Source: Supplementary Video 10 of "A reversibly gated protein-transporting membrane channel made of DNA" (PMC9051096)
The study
The authors build a large DNA channel (LGC) with a hinged lid, designed to be opened by a DNA "key" and closed by a "reverse key". Cholesterol anchors are added to attach it to lipid bilayers. They test it on giant unilamellar vesicles (GUVs), which are cell-free lipid spheres.

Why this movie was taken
It is the open-lid, cholesterol-bearing condition (LGC-O +chol) of the GFP assay; other movies show no-lid, closed-lid, re-closed and cholesterol-free versions. The text links this movie to key addition; when the key was added relative to the first frame is not stated. POPC GUVs made with sucrose inside sit in a GFP solution at 37 °C. Green: GFP, supplied outside the vesicles. Red: dye-labelled DNA channel (Cy5 in the matching figure). Single-panel confocal time-lapse, 12 frames, printed clock 00:00 to 02:45 (hh:mm), so about 15 min per frame if evenly spaced. White scale bar; length not stated for the movie.

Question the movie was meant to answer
How are GFP and the channel distributed relative to the vesicles over time, and does this differ between vesicles?

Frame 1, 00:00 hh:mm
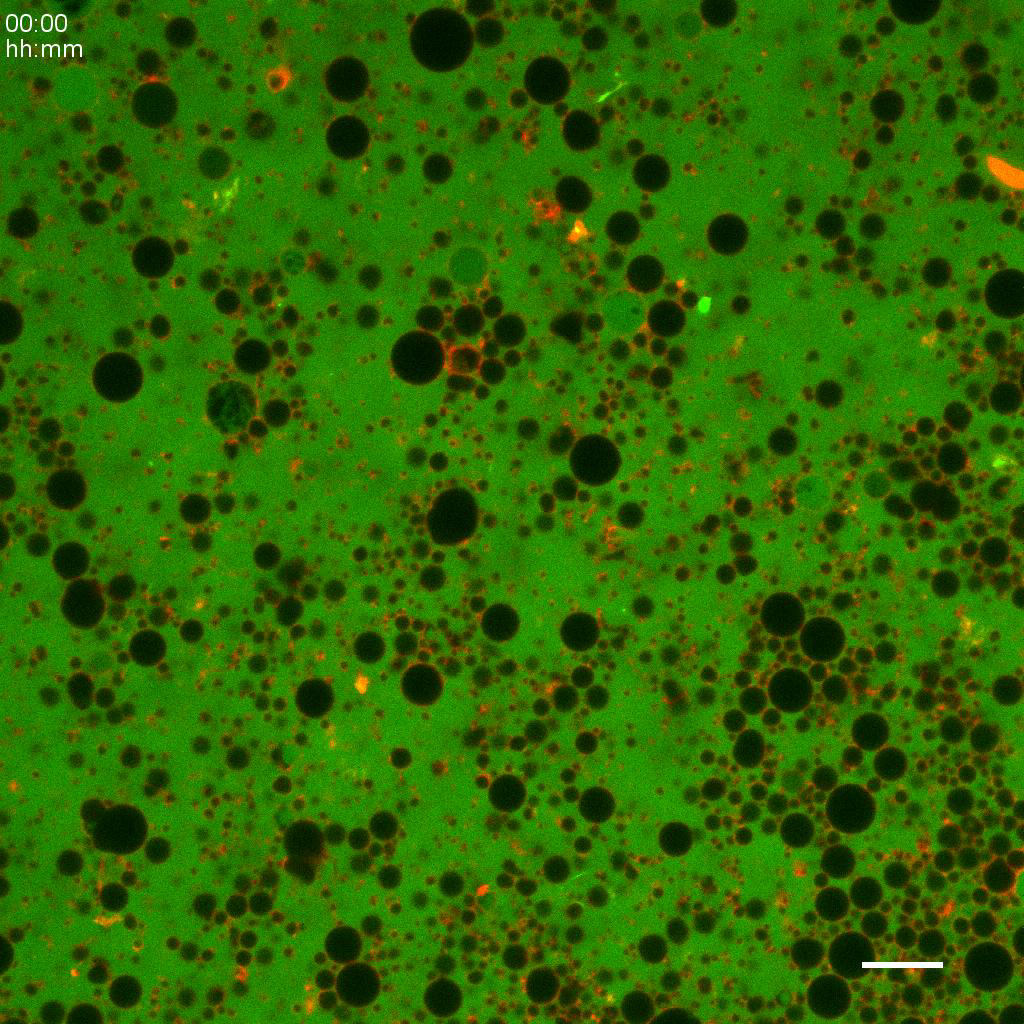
These giant vesicles are cell-free spheres of POPC bilayer, holding sucrose and bathed in GFP. A folded protein of about 27 kDa essentially cannot cross an intact lipid bilayer, so a lumen should stay GFP-free unless the membrane is breached. The DNA channel is meant to provide that breach: its cholesterols anchor the hydrophilic origami in the bilayer, and its lid, opened by the key, should leave a pore wide enough for GFP. The experiment asks whether GFP enters, and whether vesicles fill alike; with no pump or energy source, entry would be diffusive and stop when inside matches outside.

At clock zero most vesicles are sealed, their lumens dark against the GFP bath. Channel dye already outlines many membranes, strongly at some contacts between clustered vesicles, and also sits in bright clumps, probably aggregated origami or lipid debris. Dye at the rim shows binding, not insertion or an open pore. A few vesicles already hold GFP, some nearly at bath level and others partly, so permeability differs between vesicles. Early channel entry, a leaky membrane or transient rupture could each explain them, especially as the time of key addition is unknown. The weaker darkness of many small vesicles is probably out-of-focus bath signal rather than entry.

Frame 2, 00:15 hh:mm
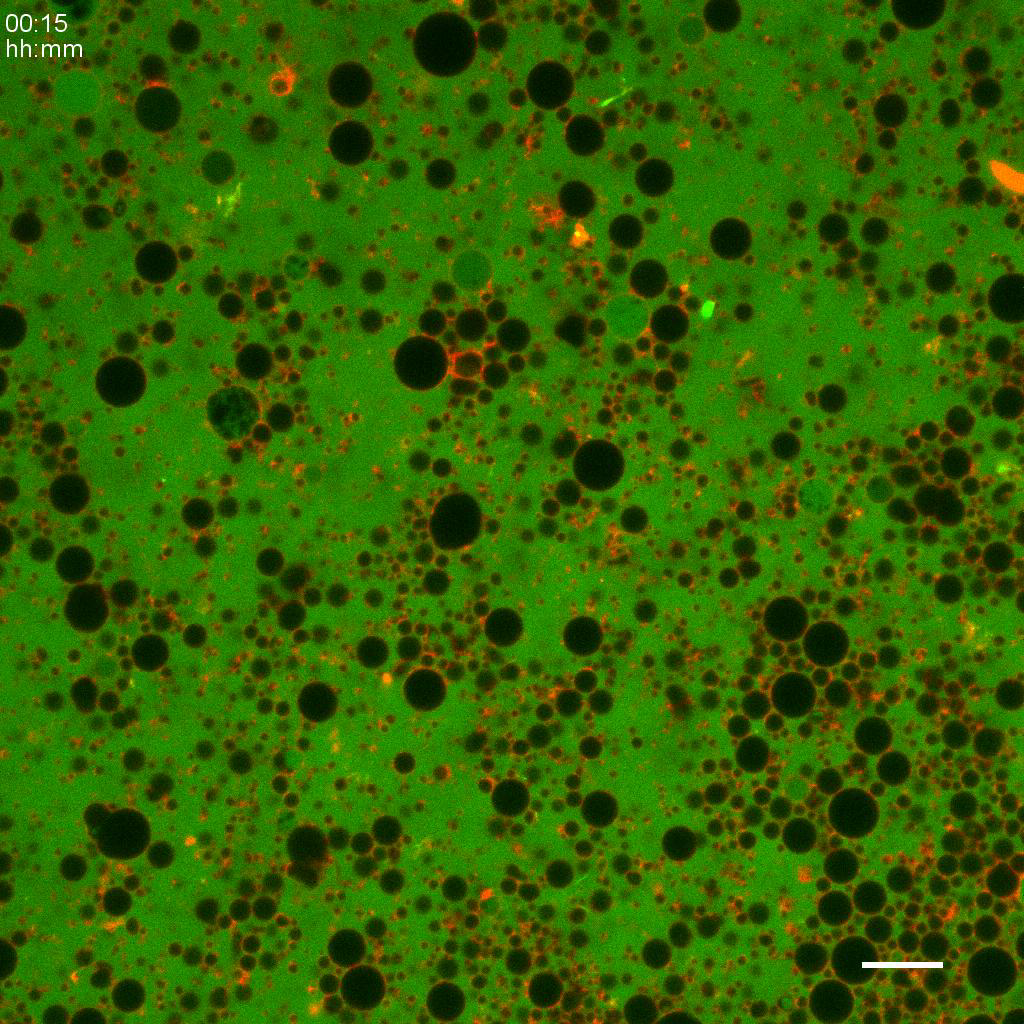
Most of the vesicles stay sealed to GFP through these 15 minutes: the large lumens remain about as dark as before, and I can follow no clear case of a dark one filling. Channel dye looks somewhat crisper around many membranes and contacts, so more origami may be binding, though sharper focus would look much the same. A coated rim beside an empty lumen suggests that anchoring alone does not let GFP through, probably because few channels there have inserted across the bilayer with the lid open.

The partly filled vesicles also stay close to their earlier levels, below the bath. That fits either a past leak that has resealed or continuing entry too slow to see yet. For diffusion through pores, filling time rises with lumen volume and falls with the number of open pores, so a large vesicle with one or two channels could need far longer than this interval. A couple of small lumens look slightly more GFP-rich, but the difference is too slight to call entry.

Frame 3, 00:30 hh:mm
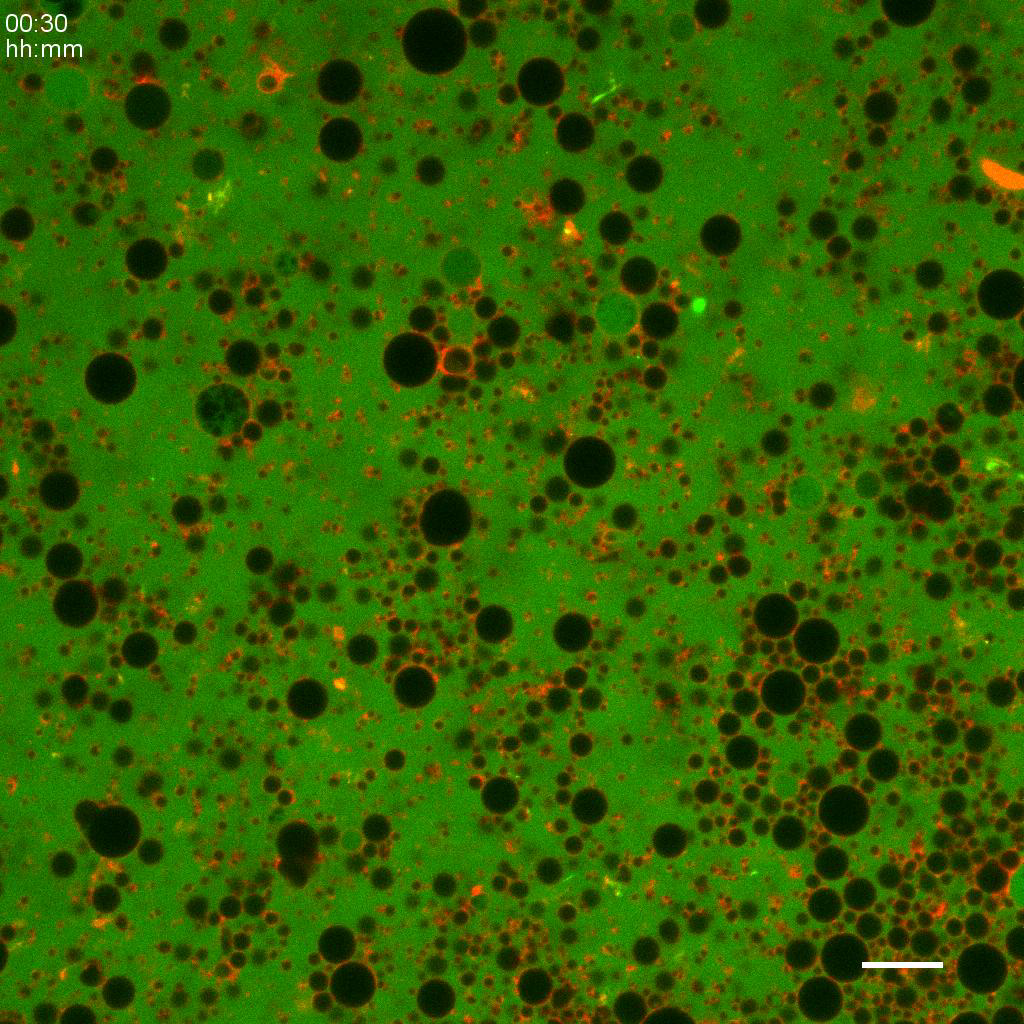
At least one sealed vesicle has now become permeable to GFP. In the cluster beside the vesicle with the strongest channel coat, a vesicle whose lumen was dark at 00:15 now holds GFP at about bath level, with a faint round boundary still visible. A smaller vesicle, in the lower-left part of the field, did the same. Their neighbours stay dark, so entry depends on the individual membrane and not on a general failure of the bilayers.

Filling was nearly complete within one 15-minute interval, which fits GFP diffusing through several open channels. A transient rupture that resealed would look the same, since the fast phase falls between frames. The heavily coated neighbour remains largely GFP-free, so bound channel alone does not predict entry; inserted, open pores are probably what matters.

Most large lumens show no change, and the vesicles that were already partly filled remain near their earlier levels. A mottled vesicle, with GFP lying between dark bodies that are probably smaller vesicles trapped inside it, also holds its level relative to the bath, so it is gaining no GFP that I can detect.

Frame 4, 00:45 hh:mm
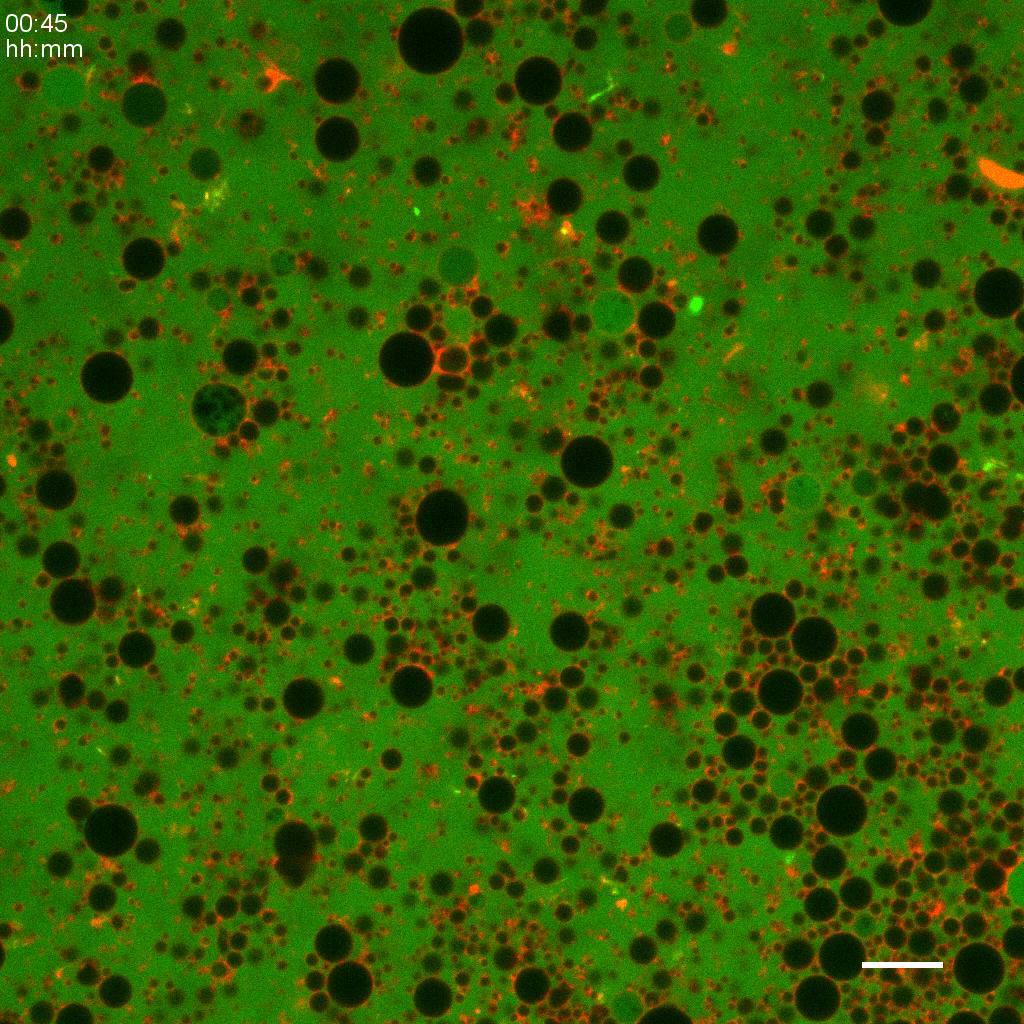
GFP is now entering more vesicles, and one of the larger ones has been caught partway. Near the upper left, a vesicle with channel-rich material against its rim was dark at 00:30 and now holds a faint, even GFP level well below the bath. It keeps its round outline and size, so it did not burst. Slow diffusion through a few open channels would look like this, as would a brief leak that has already resealed. If its pores stay open, its lumen should keep brightening.

Smaller vesicles went further in the same interval: one above the mottled vesicle and another at the lower edge changed from dark to nearer bath level. That fits faster filling of smaller volumes, though pore number may differ too.

Their neighbours, including most large vesicles and the heavily coated one, remain largely GFP-free. Permeability is thus still appearing vesicle by vesicle, probably as rare insertion or opening events. The older partly filled vesicles show no clear rise, which favours resealed leaks or very slow entry.

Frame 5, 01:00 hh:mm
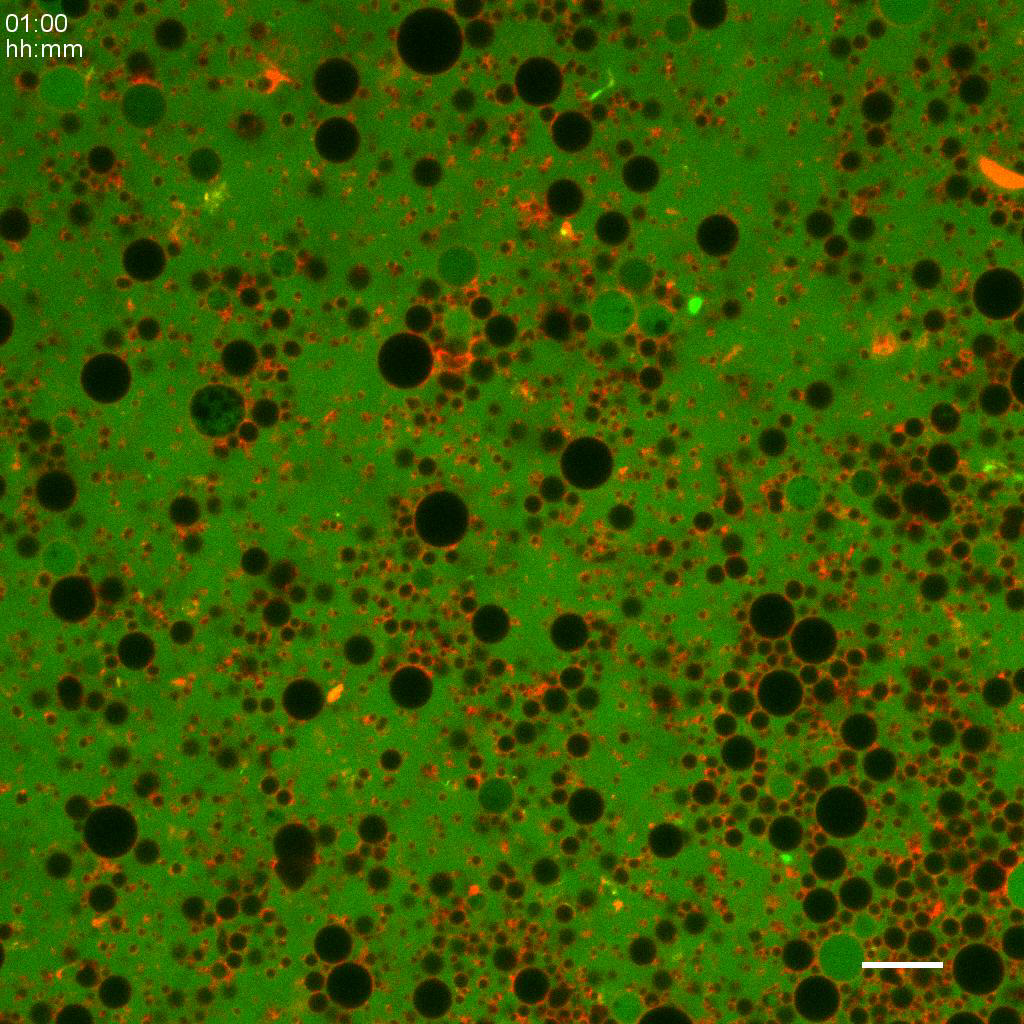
GFP entry has picked up: about ten vesicles became permeable in this interval, more than in any earlier one, and large ones are now among them. A large vesicle near the lower right and another at the upper right edge went from dark to near bath level. One at the left went the same way while the vesicle touching it stayed dark. Faint round boundaries persist, so GFP probably crossed standing membranes.

A smaller vesicle in the lower middle is only partly filled, so size alone does not set the speed; open-pore number and start time probably matter too. Two neighbours of an already filled vesicle also gained GFP together, perhaps through a locally high channel dose or disturbance at their contacts. One still holds a dark patch, probably a sealed inner vesicle.

The vesicle caught partway at 00:45 has kept filling, to about half the level of the bath around it, and is still round and the same size. Its leak therefore stayed open or reopened, as a few lasting pores would allow, whereas a single brief rupture should have left it at its first level. A small, strongly coated vesicle has lost its round outline, either collapsing or slipping out of the focal plane, so membrane damage may occur as well.

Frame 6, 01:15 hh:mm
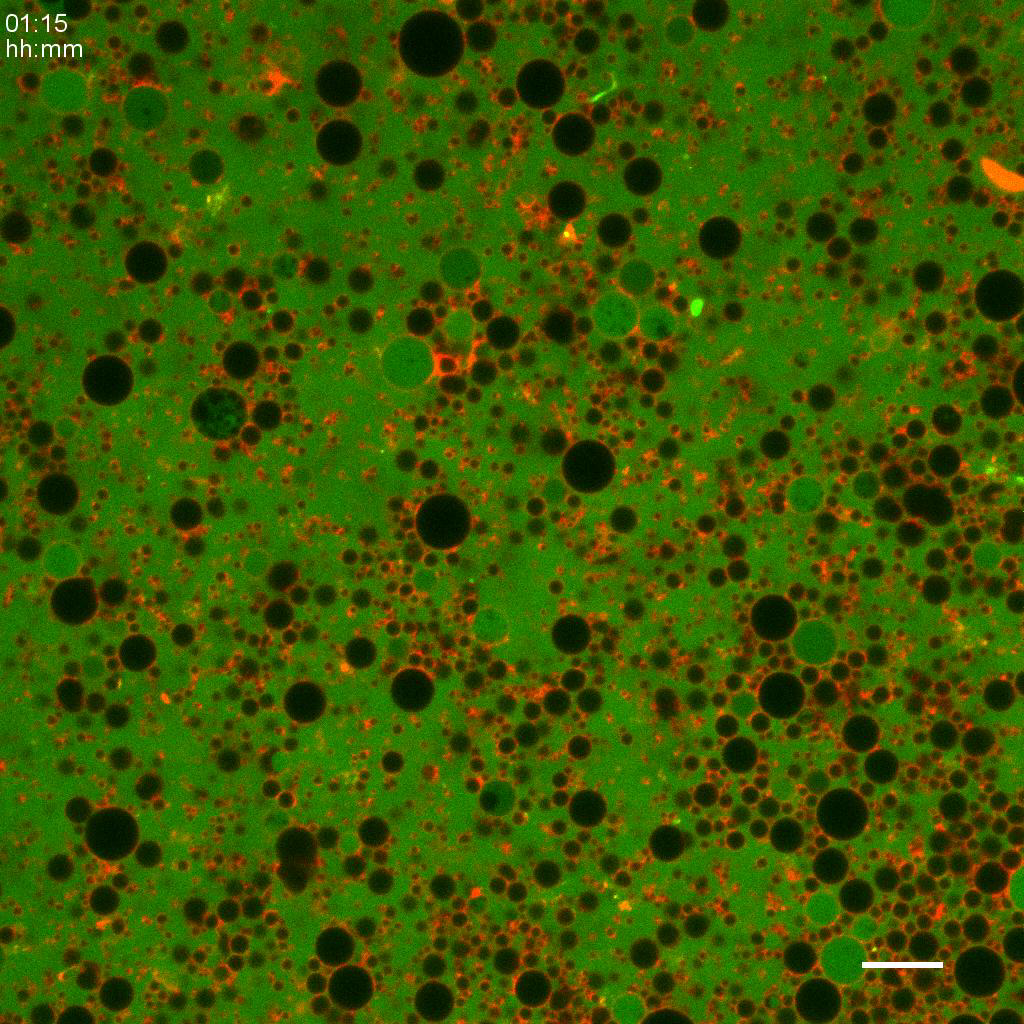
GFP keeps entering one vesicle after another, and now it has filled one of the largest. This vesicle, touching the bright channel-rich material where a coated vesicle seemed to collapse, was fully dark at 01:00 and is now at about bath level. It is still round and about the same size, so lasting collapse is excluded, though a brief rupture that resealed is not. Channels concentrated at the contact, or membrane stress there, could explain why it opened. A small dark lumen persists within that material, so at least one membrane there remains sealed despite its dense coat.

Several others also filled from dark, including a mid-sized vesicle near the centre and a large one in the lower-right cluster, which is slightly below the bath. Two large vesicles beside the latter stay black, again pointing to membrane-by-membrane entry, probably through rare insertion or opening events. The vesicle caught partway at 00:45 has brightened again, to roughly 70% of its surroundings, in a smaller step than before. Such slowing is what diffusion through open pores predicts as the difference between inside and outside shrinks.

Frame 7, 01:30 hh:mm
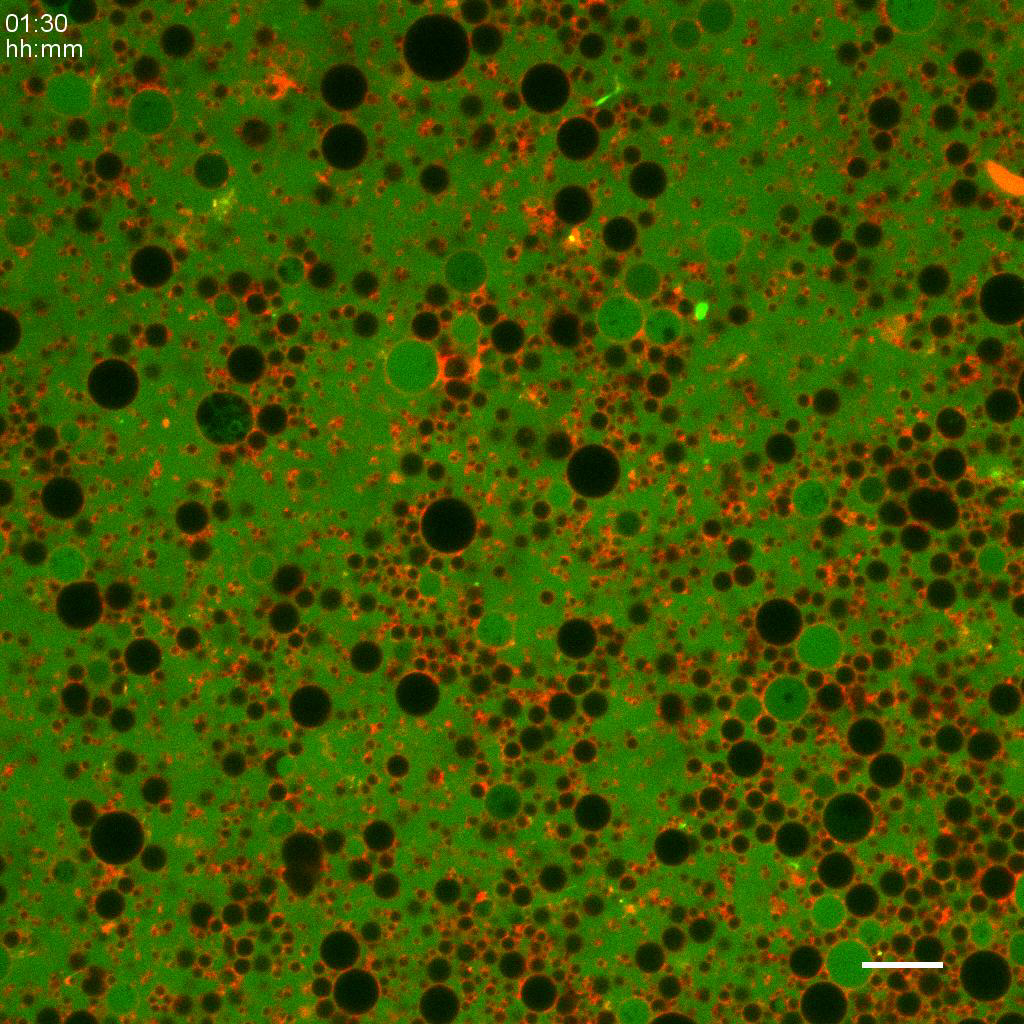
GFP entry continues to spread, and a second vesicle now shows that its leak stayed open. The large vesicle in the lower-right cluster that sat slightly below the bath at 01:15 has risen to bath level or above while staying round; the excess is probably only apparent, because crowded GFP-free vesicles dim the bath signal around it. Continued filling across two frames fits persistent pores better than one brief rupture that resealed, though repeated leaks could do the same.

One of its two black neighbours has now become substantially filled, with a small dark spot inside that is probably a sealed inner vesicle. A still larger vesicle lower in the cluster holds only a faint, even GFP level, so it was probably caught early or has few open channels for its volume; the next frame should tell.

Elsewhere, a large vesicle right of the upper centre went from dark to near bath level, and one at the top edge filled partly. Many equally exposed vesicles remain dark. The vesicle caught partway at 00:45 has risen once more, to over four-fifths of its surroundings, so its slow leak remains open.

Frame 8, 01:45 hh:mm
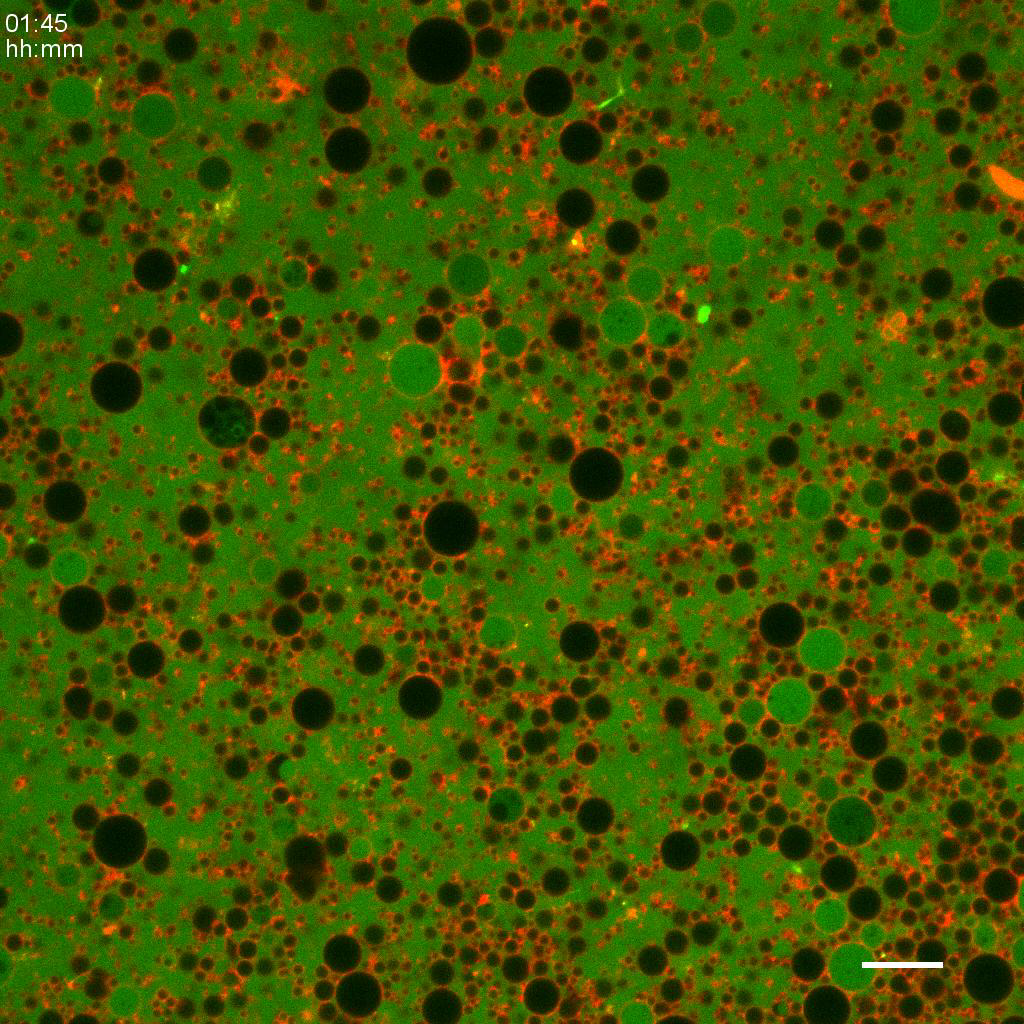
GFP is still entering through leaks that stay open, and the largest partly filled vesicle in the lower-right cluster now shows this directly. Its lumen held a faint GFP level at 01:30 and is clearly brighter now, though below the bath, while the vesicle stays round at the same size. Continued filling across two frames fits a few persistent pores feeding a large volume, and argues against one brief rupture that resealed. Its neighbour, substantially filled before, has reached about bath level, and the dark inner spot is gone from view; that inner vesicle may have filled or drifted out of focus.

New entry continues too: a mid-sized vesicle beside the heavily coated cluster went from dark to partly filled, and a small one at the right went nearly to bath level within the interval.

Most large vesicles remain black, including one touching a filled neighbour. The vesicle caught partway at 00:45 is now almost level with its surroundings, about an hour after GFP first showed in it. By contrast, the vesicle at the top edge that filled partly by 01:30 has gained nothing since. Its leak has probably closed, so not every breach lasts.

